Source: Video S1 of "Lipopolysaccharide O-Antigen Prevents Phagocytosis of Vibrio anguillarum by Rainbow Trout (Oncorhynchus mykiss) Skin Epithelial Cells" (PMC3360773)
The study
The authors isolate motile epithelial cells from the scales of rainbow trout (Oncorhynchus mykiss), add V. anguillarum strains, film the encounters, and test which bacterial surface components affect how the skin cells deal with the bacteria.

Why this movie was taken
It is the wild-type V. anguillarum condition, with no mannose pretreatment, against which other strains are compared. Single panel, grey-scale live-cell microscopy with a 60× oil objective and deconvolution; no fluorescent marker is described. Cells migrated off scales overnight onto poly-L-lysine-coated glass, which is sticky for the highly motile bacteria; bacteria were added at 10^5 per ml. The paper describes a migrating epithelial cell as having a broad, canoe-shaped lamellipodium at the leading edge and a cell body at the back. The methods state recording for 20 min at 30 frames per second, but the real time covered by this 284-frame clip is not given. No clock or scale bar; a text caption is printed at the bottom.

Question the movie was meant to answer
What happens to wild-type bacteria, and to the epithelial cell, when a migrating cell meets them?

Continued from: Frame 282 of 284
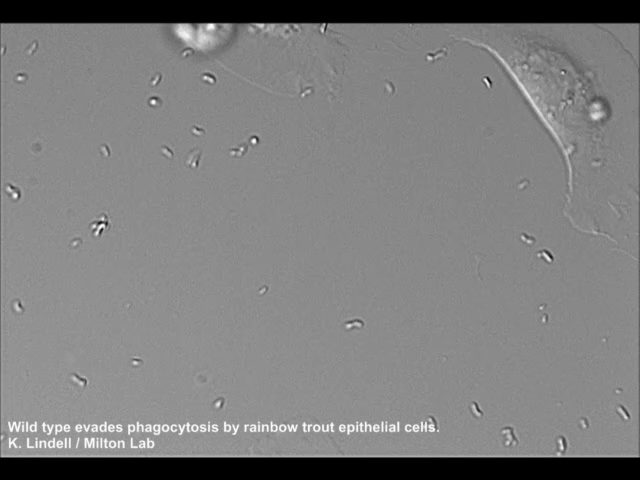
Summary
A single trout keratocyte crawls across a partly immobilised lawn of Vibrio anguillarum without forming a visible phagocytic cup. In fish keratocytes generally, actin assembly pushes the lamellipodium forward while myosin contraction pulls the rear. Here the front keeps advancing while the flanks repeatedly collapse and respread, as in the intervals ending at frames 52, 122, 154, 188, 250 and 282, and by the end the cell has turned.

Bacteria meet four outcomes. Two rods keep their place on the glass as the whole cell passes: the first is reached by frame 8 and clear by frame 67, the second is entered by frames 188 to 217 and clear by 282. Others vanish at the front (frames 67, 94, 109, 217 and 282), probably by swimming off. Some move with the edge for a while (frames 109 to 154), pushed or adhering. At least one rod-like body is drawn inward: it crosses the flank nearer the bright rear body during frames 1 to 52, coming nearly three bacterial lengths closer, then rides at the end of the cell body. A second spread cell touches the other flank from about frame 250. Real time is not given and the film jumps between frames 281 and 282, so speeds cannot be stated.

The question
When the migrating cell meets wild-type bacteria, most are overridden, leave or briefly ride at its margin, and the cell keeps crawling. The movie answers the question partly. The two overridden rods are clear: frames 39, 67 and 109 show the first, frames 217, 250 and 282 the second. The exceptions matter. The rod drawn in by frame 52 may be inside or only stuck to the surface. A faint body is lost at the cell body's front before frame 109, and a rod moves over the sheet just before the final jump. In the same paper's movie of the Δwzt mutant, bacteria also reach the cell body and ride with it, and that cell carries many more dark-rimmed bodies. "Evades" therefore fits most encounters here, but complete absence of uptake is not shown, and one wild-type cell cannot show the cause.

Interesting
First, the cell leaves a nearly empty track. In a rough count of bacteria clear of the cell in frame 1, about 10 of 12 in its path are gone by frame 281, against 1 of 22 outside it. Contact may trigger detachment, or the cell may sweep or pick up bacteria. I am confident of the clearing, not its cause. Compare loss rates at and away from the edge, using non-motile mutants and fixed bacteria.

Second, rods at the leading edge ride there without passing inward (frames 109 to 154), yet one already over the flank was carried to the cell body. Loose binding at the rim and firmer binding to the sheet, with retrograde flow carrying it back, could explain the difference. My confidence is low to moderate. Label outside bacteria with an antibody that cannot enter the cell, and image actin and membrane.

Third, the flanks spread and release repeatedly, sometimes in alternation, and the body shifts with them (frame 188). In other keratocytes, strongly adhesive surfaces bring asymmetry and travelling waves of protrusion [PMC3086868], so sticky glass may contribute. I am confident of the cycles, less of steering. Track flank area and heading with and without blebbistatin, on less sticky glass, and without bacteria.

